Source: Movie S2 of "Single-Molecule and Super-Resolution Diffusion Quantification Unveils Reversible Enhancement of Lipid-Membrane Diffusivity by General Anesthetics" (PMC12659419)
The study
The authors ask how general anesthetics act on the physical properties of lipid membranes, using synthetic lipid bilayers on glass, liposomes and cultured cells.

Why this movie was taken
It follows a cell-free, glass-supported bilayer of the lipid DOPC that fully covers the coverslip, while chloroform is added to the buffer (PBS) above it to a nominal 33 mM. There are no cells or proteins. The only signal is a fluorescent lipid, TopFluor PC, mixed in at about 0.1%, so brightness reports where labelled lipid is. Single-panel, wide-field epifluorescence, 60x water-immersion objective, room temperature not stated for this recording. Recorded at 10 frames per second; the printed clock runs from -19.9 s to 130.1 s, with 0 s taken as the chloroform addition. The dark curved border is the microscope field diaphragm, closed down to help focus on the featureless bilayer. The white bar is a scale bar; its length is not given in the available text.

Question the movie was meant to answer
Does the look of the bilayer change when chloroform is added, and if so how, where and how quickly?

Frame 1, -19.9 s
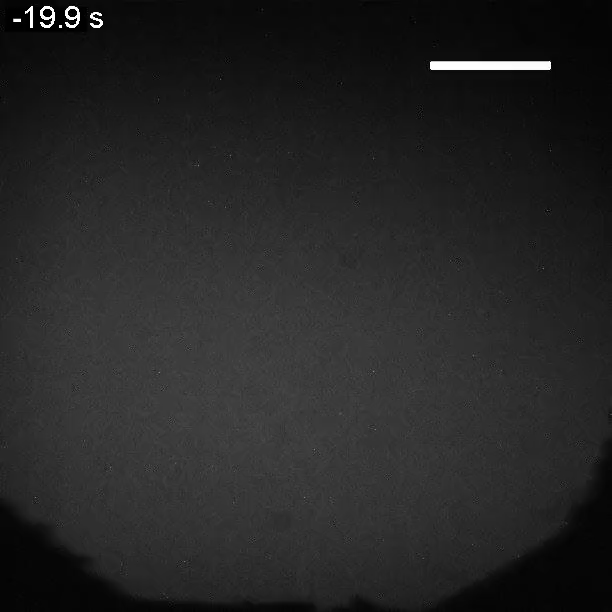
The system is a single DOPC bilayer, two lipid leaflets resting on glass over a nanometre-thin water film and facing PBS above. DOPC's two unsaturated chains pack loosely, so at ordinary room temperature the lipids are known to form one fluid phase, in which they diffuse sideways and tend to even out differences in composition. TopFluor PC, a sparse tracer, reports where that lipid sheet lies. Because the sheet covers the coverslip and adheres to it, it has little free edge into which it can spread.

The experiment asks what happens when chloroform, a small lipophilic anesthetic, enters from the buffer. In other membrane work, such molecules partition among the lipids, where they can increase area per lipid and soften the bilayer. Here any added area would probably have to be compressed or pushed off the glass as buds or tubes. With no proteins or cytoskeleton present, any response must come from lipid, solvent and support.

Twenty seconds before addition, the bilayer is continuous and essentially featureless: TopFluor PC shows no holes, domains or protrusions at this resolution, and the broad shading fits uneven illumination. The few faint specks may be unfused vesicles or camera noise. Uniform brightness fits a fluid sheet, but one frame cannot demonstrate lipid mobility.

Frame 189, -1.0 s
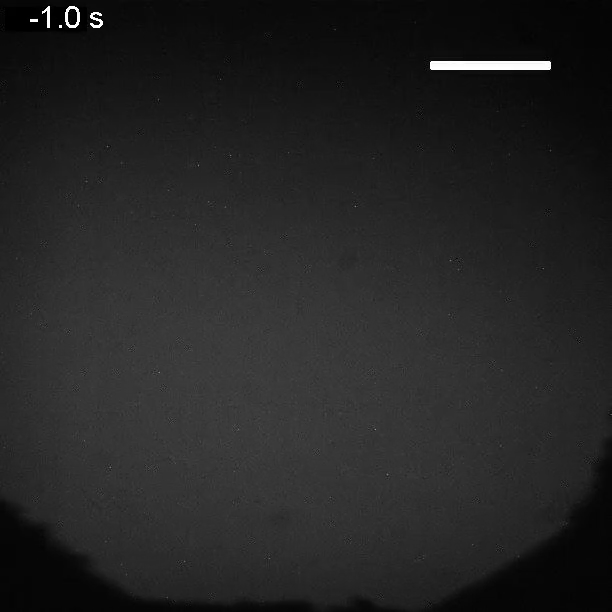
The bilayer stays a continuous, adhered sheet throughout the 19 seconds before chloroform. It forms no buds, tubes or spreading gaps, and TopFluor PC shows no regional gain or loss of labelled lipid. The one measurable change is an even fade of about 4%, slow enough to be bleaching of the dye by the excitation light. This is a baseline: illumination and resting on glass in PBS do not by themselves visibly remodel the membrane over this period. Lipids are probably still exchanging places constantly, but in a uniformly labelled sheet that motion leaves no pattern, so the stillness says nothing about fluidity.

Many of the faint specks recur at the same places, so random camera noise, suggested earlier, cannot explain those; they are more likely defective camera pixels than vesicles stuck to the support. Two faint, blurred dim patches also persist without growing, which fits dust in the optical path better than opening holes, though a fixed support defect remains possible.

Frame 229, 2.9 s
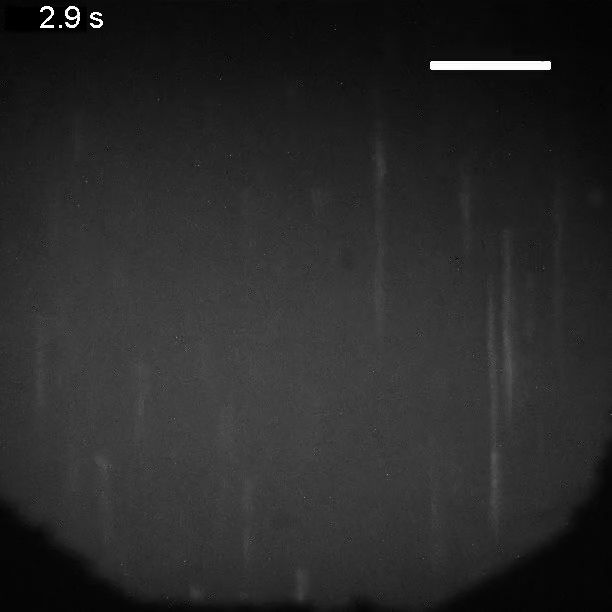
The bilayer brightens as a whole and begins shedding lipid area out of its plane about two seconds after chloroform addition. The sheet's TopFluor PC signal starts to rise by 1.7 s, before any structure is visible, and is about 15% higher by 2.9 s, at nearly the same rate everywhere. So even a rise seems too large for tighter lipid packing; chloroform entering the lipids may change the dye's emission or orientation, but the movie does not identify the cause.

By 2.3 s a few small, blurred protrusions appear, and by 2.9 s long parallel streaks cross much of the field. Several streaks start almost exactly where those early spots stood and extend one way, so they are most likely membrane tubes rooted in the sheet and drawn out by buffer flow. Vesicles smeared by fast flow could look similar, but would not be expected to share those starting points.

The delay probably reflects chloroform's arrival and mixing. Chloroform probably expands and softens the adhered sheet, favouring buds that flow can stretch; flow alone might pull tubes, and no buffer-only control is shown here. The sheet between the streaks stays continuous, without visible holes, so neighbouring fluid lipid can probably feed the tubes.

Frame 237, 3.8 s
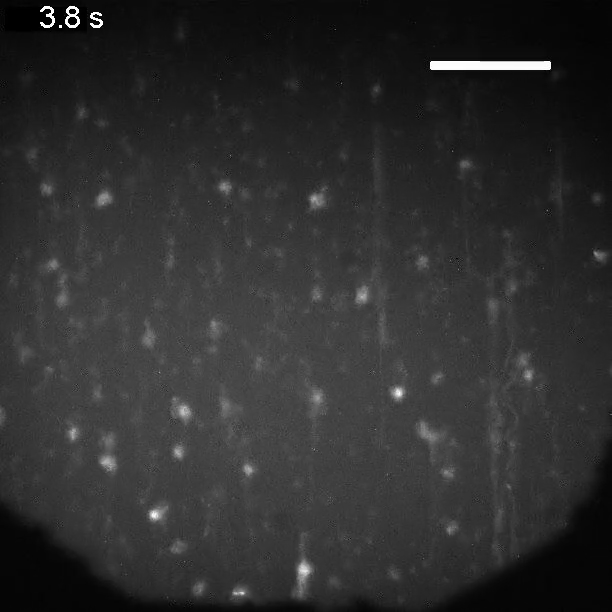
The bilayer is now pushing out membrane at dozens of separate sites, and its protrusions change from stretched streaks to compact clumps. Short, blurred streaks multiply by 3.2 s; by 3.5 s many spots are compact, and they stay in place and mostly brighten through 3.8 s. Several sit at or near the upstream ends of earlier streaks, strengthening the case for tubes rooted in the sheet. Others appear where no streak was evident, so new sites are joining, although vesicles landing from the buffer could explain some of those.

The flow has probably weakened, letting tubes recoil or crumple beside their roots and stack labelled lipid in the light path. Surviving threads now waver instead of lying straight, as slack, flexible tubes would. Tube collapse alone could brighten a spot, but protrusions grow from about 2% to 7% of the sheet's own signal during this interval, so lipid is still leaving the plane.

The sheet shows no holes and does not dim while supplying this lipid. Its own signal is now about 24% above baseline and the rise is slowing. Withdrawal of lipid alone would not brighten it, so area expansion probably pays for the shed membrane while a change in the dye's emission, of unknown cause, lifts the signal.

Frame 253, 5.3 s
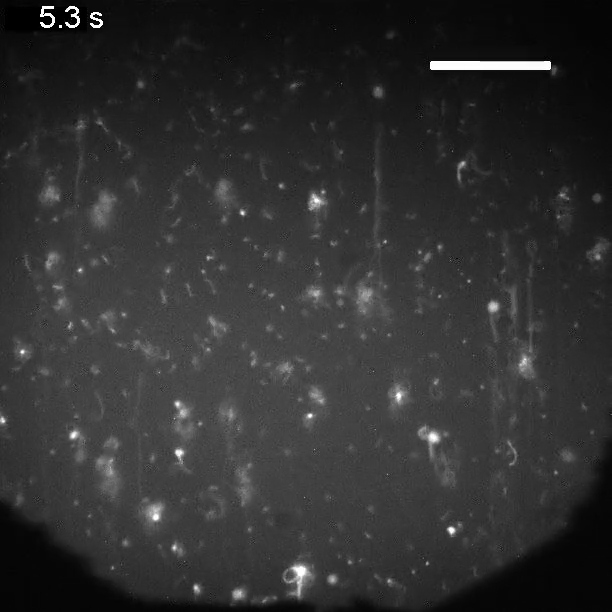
The bilayer now puts out fine tubules across nearly the whole sheet, adding many small sites to the larger clumps. From 4.1 s TopFluor PC marks new points between the clumps, and by 4.7-5.3 s many are short, curved threads pointing in various directions, as flexible tubes would once the flow slackens. Sharper focus may exaggerate the increase, but the wide spread fits chloroform entering the sheet everywhere and forcing excess area out locally.

The clumps diverge: some loosen into broader, dimmer clouds, probably tubes uncoiling or rising out of focus, so the steady brightening I noted earlier did not continue everywhere. Near the fading long streaks, one round bulb with a short tail condenses by about 5 s, consistent with a tube retracting into a rounder bud. Another large clump shows a ring beside it, either a looped tube or a hollow vesicle seen in outline. The sheet shows no clear holes, so area is still leaving it without visible rupture.

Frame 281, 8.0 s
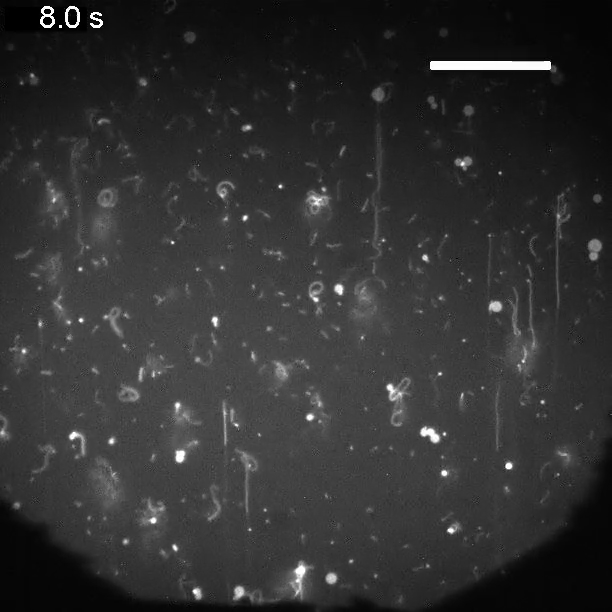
The shed membrane is now reorganising, with some tubes collapsing into rounder bodies while others persist as threads and loops. One short, bright rod contracts into a compact blob between 7.1 and 8.0 s, a tailed clump becomes a row of beads by 6.8 s, and the bulb with a tail ends as two joined spheres. Rounding lowers bending cost, and chloroform-softened, low-tension tubes probably widen as lipid and water enter. Evenly filled discs could instead be folded membrane or chloroform-rich droplets, if mixing is locally incomplete.

Several hazy clumps resolve into hooks, rings and a double loop, so they were probably tangled tubes opening out or settling toward the glass and into focus. Straight threads reappear along the original flow direction, some beside old clumps, which suggests residual flow or pinned ends. The sheet remains free of visible holes; with fewer obvious new sites, reshaping now outpaces fresh budding.

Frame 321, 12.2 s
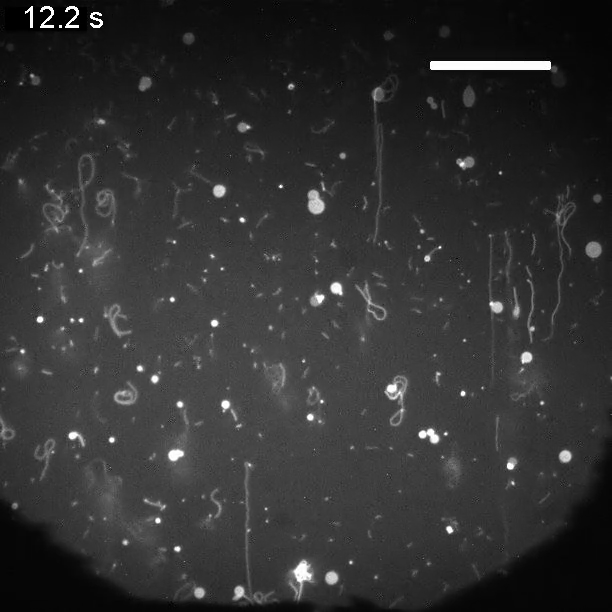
The shed tubes are now collapsing one by one into round bodies, each holding its shape for a while and then giving way abruptly. A rod thickens and shortens, then becomes a blob at one end by 9.5 s; a curled tube rounds up between 9.5 and 10.1 s, and the large looped tangle becomes two touching discs between 10.7 and 11.3 s. Such switches suggest each tube crosses an instability, probably as chloroform lowers bending stiffness or spontaneous curvature, letting tubes swell and merge with themselves.

Two touching discs also become one by 9.5 s, most simply by fusion. Vesicles or chloroform-rich droplets could both fuse, but another disc stretches into a tapered lens, which favours floppy membrane there.

Collapse is not universal: a hooked thread straightens and lengthens, probably as residual flow takes up its slack, while a hazy clump resolves into a hairpin. The sheet still shows no visible holes.

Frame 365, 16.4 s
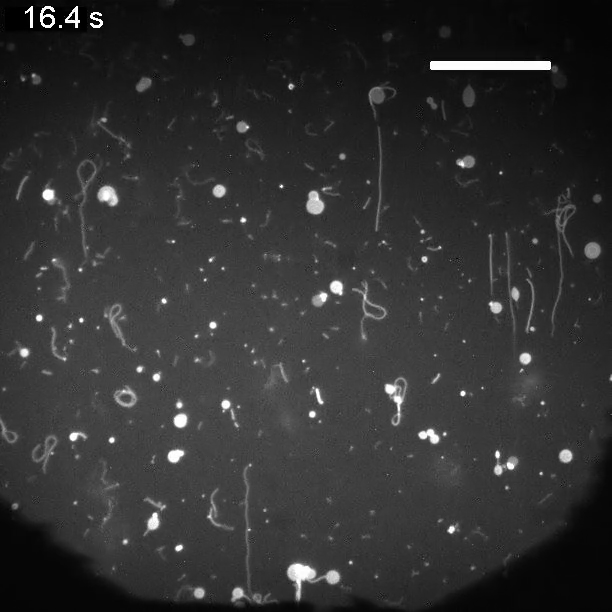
The shed tubes continue collapsing at separate times, and two of them show intermediate stages. The lower part of a long, faint thread shortens into a bright rod with a bulb at its end by 14.3 s, then becomes two beads joined by a thin neck by 15.8 s. Shortening while brightening suggests lipid is being gathered into a wider or folded tube. The neck resembles pearling, in which tension or altered curvature makes a tube bead.

A coil first loosens a trailing thread, condenses into a compact spot by 14.9 s, then expands into a larger, lobed body by 15.8 s. That fits packed membrane unfolding or taking in water better than a droplet simply rounding up, though chloroform-rich lipid remains possible. The star-shaped tangle also smooths into rounded lobes on a stalk.

Neighbouring straight threads and a ring persist, so collapse probably depends on each tube's own tension, attachments or lamellarity as well as chloroform. The sheet still shows no holes.

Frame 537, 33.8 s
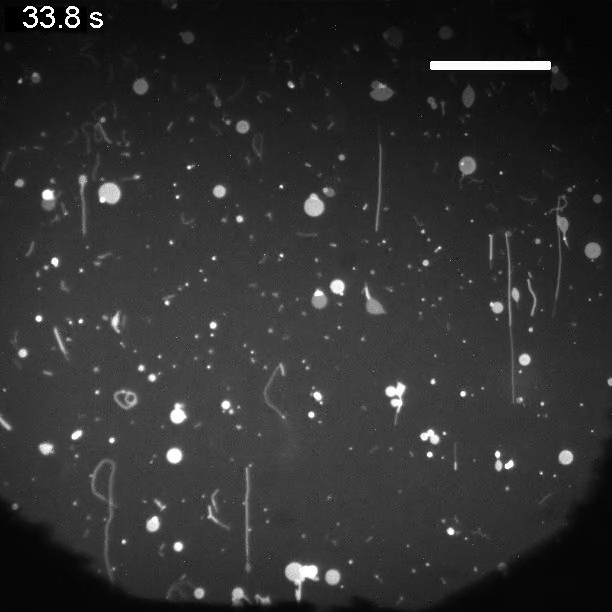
The shed tubes keep collapsing one at a time, now over tens of seconds, and some of the resulting bodies slowly unfold. The looped thread near the centre gathers into a bright, tailed body by 19.4 s. Over the next 14 s its bright core gives way to a broad, dimmer patch with a pointed corner. Stacked lipid is probably spreading into a thinner, floppy sac still pinned to its surroundings, because surface tension should round a free droplet. Nearby, a dim disc carries a persistent bright cap, perhaps membrane not yet unpacked.

Collapse can start within a single tube: one double-looped tangle loses its lower loop by 19.4 s and its upper loop by 22.1 s. A short rod holds until 28.1 s and then rounds up by 30.8 s, while another loop shrinks into a bulb on a straight thread that survives. Long straight threads mostly persist, so tension or end attachments may stabilise them. Elsewhere, haze resolves into long hairpins as slack tubes settle. The sheet shows no visible holes.

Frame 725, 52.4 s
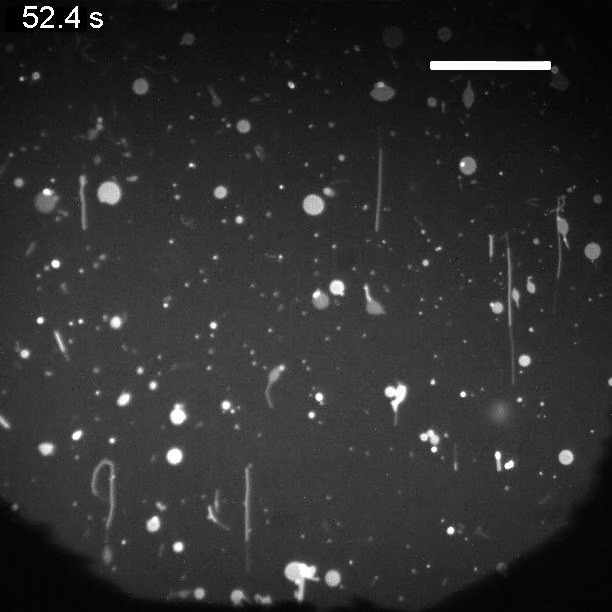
The shed membrane keeps gathering into wider bodies, and compact ones keep merging or unpacking. A wavy thread collapses into a tapered body within 0.6 s, by about 35 s, while the central curved thread turns into a swollen body with a short tail by 40.1 s and then holds that shape, so collapse can stop partway, perhaps because the tail remains pinned. A coiled ring opens at 40.1 s and ends as a compact oval.

A large disc absorbs the small bud on its rim by about 37 s, probably by fusion. In one bead cluster, by contrast, a lower bead moves up against its neighbours and stays a separate body, so contact does not guarantee fusion. A bright cap shrinks to about half between 34 and 46 s as its attached dim disc nearly doubles in area, with their summed TopFluor PC nearly unchanged, supporting the idea that packed lipid unfolds into a thinner sac.

Long threads were less stable than I suggested: several shorten, and the looped one leaves a dim swelling below its retracted end, so tension or attachment only delays collapse. A blurred round body appears by 46.1 s, probably above the focal plane. The sheet still shows no holes.

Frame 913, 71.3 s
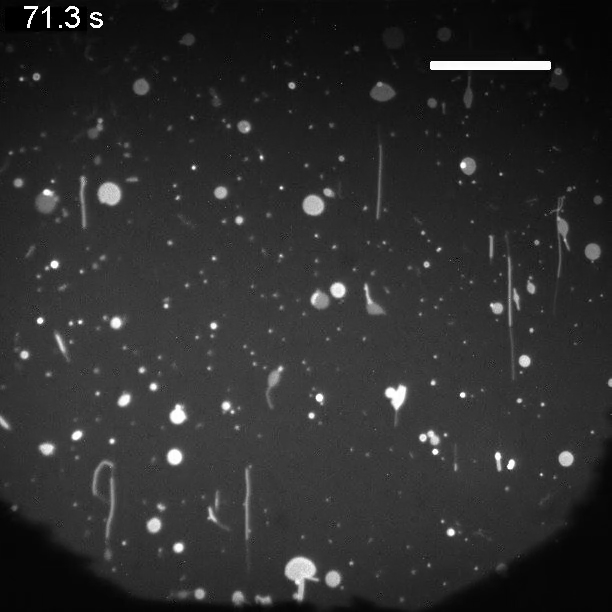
The system has slowed markedly: the shed membrane is now mostly smoothing its remaining complex bodies rather than undergoing new collapses. The heart-shaped body loses its inner gaps by 55.7 s and then holds its shape, tail intact, while the large lobed body near the field edge becomes a smooth cap on a stalk by 71.3 s. Neighbouring folds have probably fused or swollen into each other, with their stalks still pinned.

Tubes and swellings also trade membrane in both directions. The tapered lens narrows and draws out a thin thread, and the hooked thread's bright part lengthens as the swelling below it shrinks, while other threads lose length at one end. Widening is thus locally reversible, probably through small shifts in tension, which qualifies my picture of one-way collapse.

The blurred round body drifts and fades by about 62 s, consistent with a detached vesicle floating away. No holes appear in the sheet, and there is no obvious reabsorption of the shed lipid.

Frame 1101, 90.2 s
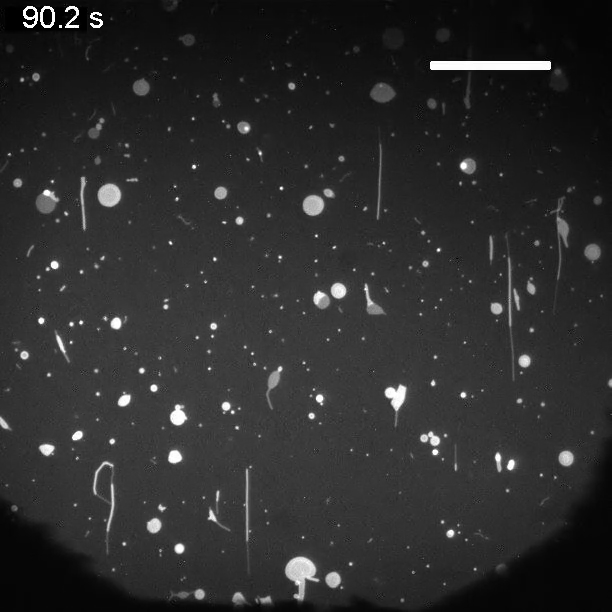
The shed membrane has reached a nearly settled state: most tubes and bodies keep their positions and outlines for 19 s, with no obvious new wave of budding. The main exception is the central disc with a bright cap, whose bright part has been spreading since about 76 s and now covers about half the body while its dim part shrinks. Its summed TopFluor PC stays nearly constant, so lipid is restacking from a thinner into a thicker layer, the reverse of the earlier unfolding. Elsewhere a large disc loses its notch, the dim swelling below the hooked thread gives way to a thin tail, and the tapered lens narrows into a thread with a small end bulb.

Focus sharpens from about 80 s, so the many crisp specks are not fresh budding. In the sharper view most dim discs shine evenly at close to three times the sheet's brightness and most brighter discs at nearly five times. Such steps are what one or two flattened sacs, each adding two bilayers above the sheet, would give, and with the bodies' angular outlines they argue against free liquid droplets. The shed lipid's share of signal no longer grows, so chloroform has probably stopped driving much new area out, and no lipid visibly returns to the sheet, which still shows no holes.

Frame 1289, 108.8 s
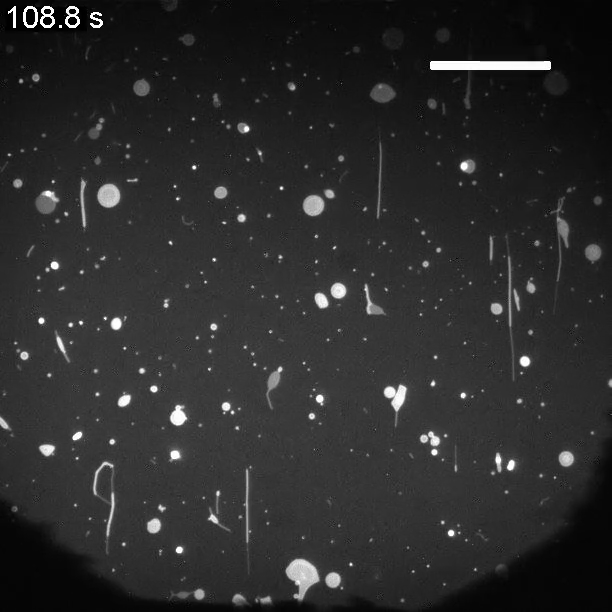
The shed membrane is still mostly settled, and the central capped disc now completes its restacking: its dim part keeps shrinking until the body is one bright, smaller oval by about 102 s. Its brightness steps from about three to nearly five times the sheet's while its summed TopFluor PC changes by only a few percent, so lipid was not lost or lifted out of focus; a flattened sac most simply folded over or stacked into twice as many layers. In another capped disc the bright part also gains at the dim part's expense. Falling chloroform could favour this by shrinking area or restoring adhesion between layers, but the movie does not report its concentration.

Other changes are abrupt. A compact body lower in the field contracts between about 99.5 and 101 s; it is too bright to tell whether its lipid is conserved. The stalked cap absorbs its side branch within about 0.6 s, near 95.5 s, and after about 100 s its bent rim merges down the stalk into a broad lobe. The heart-shaped body smooths to a taper, its neighbouring disc now distinct. These probably reflect fused folds. The long threads barely change, and the sheet shows no holes or obvious new budding.

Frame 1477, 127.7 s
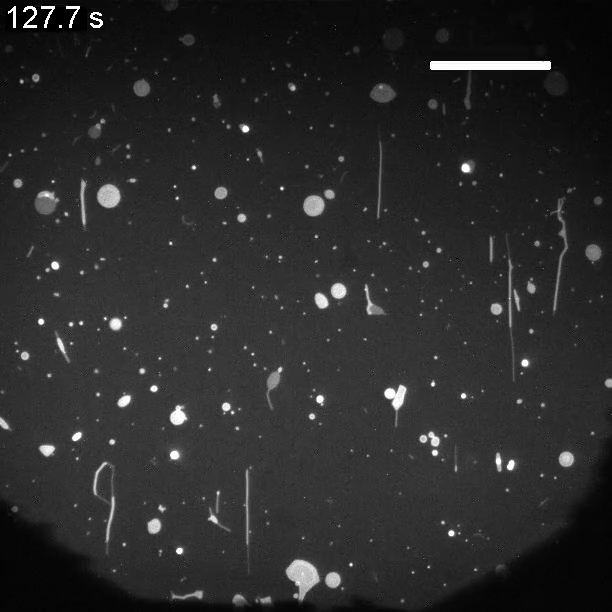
The shed membrane still relocates in isolated, abrupt steps while most bodies and long threads stay put. In the branched thread near the field edge, the spindle-shaped swelling persists for more than a minute and then collapses within about 0.3 s, just after 115.4 s, as the faint tail below it becomes a brighter, more uniform tube along its former length. The structure's summed TopFluor PC stays within about 8% through the switch, so the swelling's lipid drained into the tail rather than leaving, perhaps after a pinned fold or neck gave way. A disc and the thin swelling beside it, at the bottom of the field, similarly give way to a dumbbell-shaped bar by 121.4 s.

Other bodies compact more gradually: two capped discs lose much of their dim part to the bright part, and a short rod becomes a spot. One compact body instead becomes slightly broader and rounder, so unpacking may continue too. Local tension and adhesion therefore probably set each outcome, even if chloroform is falling. More than two minutes after addition, the sheet shows no holes and no obvious reabsorption of the shed membrane.

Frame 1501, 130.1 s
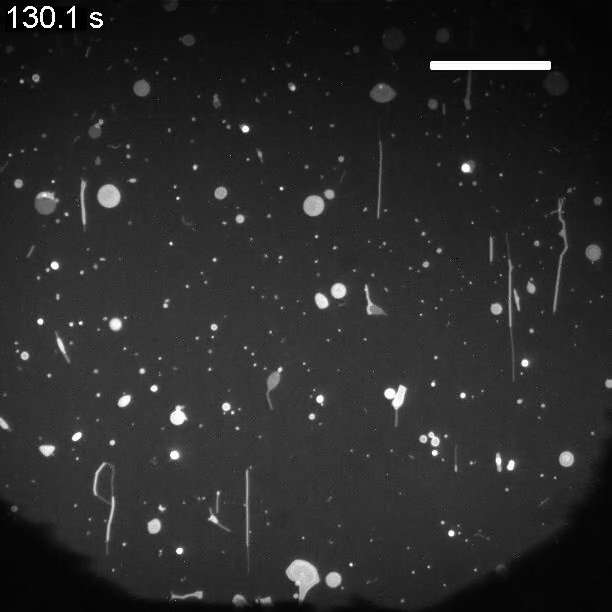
The shed membrane does not reorganise visibly over these last 2.4 s: the long threads, the capped and uniform discs, and the heart-shaped and stalked bodies all keep their outlines, and no new budding or collapse appears. Only small pieces move. One short, rod-like fragment in the left part of the field turns from lying crosswise to upright, and a small round body shifts slightly without leaving its neighbourhood. Such motion is probably thermal jostling of loosely tethered membrane, while larger bodies stay pinned by their attachments or by contact with the sheet.

The recording therefore ends with the bilayer still continuous and its surface covered in tubes and rounded bodies. The fast phase, roughly 2 to 5 s after addition, put lipid out of plane across the field; the following two minutes mainly reshaped it. The shed lipid probably sits in long-lived states held by fusion, adhesion and pinning. Without washout or a buffer-only control, this movie cannot show whether the change reverses or separate chloroform's effect fully from flow.

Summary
A DOPC bilayer on glass is a fluid sheet with little free edge, so area it gains must be compressed or leave the plane. Chloroform probably partitions among the lipids, expanding and softening the sheet; in simulations it raises DOPC's area per lipid (PMC3534722). From -19.9 to 1.4 s the bilayer stays featureless. The whole sheet then brightens by about 26% between 1.7 and 5 s, for a reason the movie does not show. Small protrusions appear by 2.3 s and flow-aligned tubes by 2.9 s; by 5.3 s clumps and fine tubules cover nearly the whole field. From about 5 to 50 s tangles open into loops and threads, while individual tubes shorten and brighten, then collapse into compact bodies, some of which merge or unfold. Signal above sheet level reaches about 10% of the sheet's own at 5.3 s and 14% by 52 s, then stays flat. After about 70 s change slows to isolated events, including gradual restacking of a capped disc (76-102 s) and draining of a swelling into a tube within about 0.3 s (after 115.4 s). At 130.1 s tubes and flattened bodies remain, and the sheet shows no visible holes; its slow fade matches the bleaching rate before addition.

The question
Yes, the bilayer's appearance changes strongly. The featureless sheet brightens from 1.7 s, acquires protrusions by 2.3 s and tubules almost everywhere by 5.3 s. By 16.4 s many are rounded bodies beside surviving threads; at 90.2 and 130.1 s a mixed, slowly changing population persists. The movie answers what, where and how quickly clearly, except that the onset includes an unknown mixing delay. It answers only partly why: chloroform arrives with flow, without a buffer-only control here, and without washout reversibility is untested. The study's recording of partial-coverage islands (Movie S1) supports area expansion: there the same addition enlarges the covered area by about 20%, mostly within a minute, similar in size to the lipid shed here. Wide-field images cannot prove that every body is attached, hollow or free of chloroform-rich liquid.

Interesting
1. Tubes collapse individually, sometimes seconds to a minute apart, in the same buffer. Each may cross an instability set by its tension, attachments or layering. I am confident of the asynchrony, less of the cause. Test: hold chloroform constant in a flow cell and measure tube width by super-resolution imaging against collapse time.

2. Most discs shine evenly at close to three or nearly five times the sheet's brightness, as one or two flattened sacs lying on it would. Dim parts also convert to bright ones with total signal nearly conserved, and the reverse occurs, so lipid restacks rather than vanishes. Fairly confident of flattening, less of what drives restacking. Test: measure height by interference or confocal microscopy, with a water-soluble dye to detect a lumen, while measuring chloroform over time.

3. The sheet itself brightens by about a quarter, almost uniformly, although it is giving up lipid; the islands of Movie S1 do not brighten. A change in dye emission or orientation is possible; low confidence. Test: measure TopFluor lifetime and polarization during addition with a buffer-only control, then use washout and FRAP to ask whether shed lipid still exchanges with the sheet.

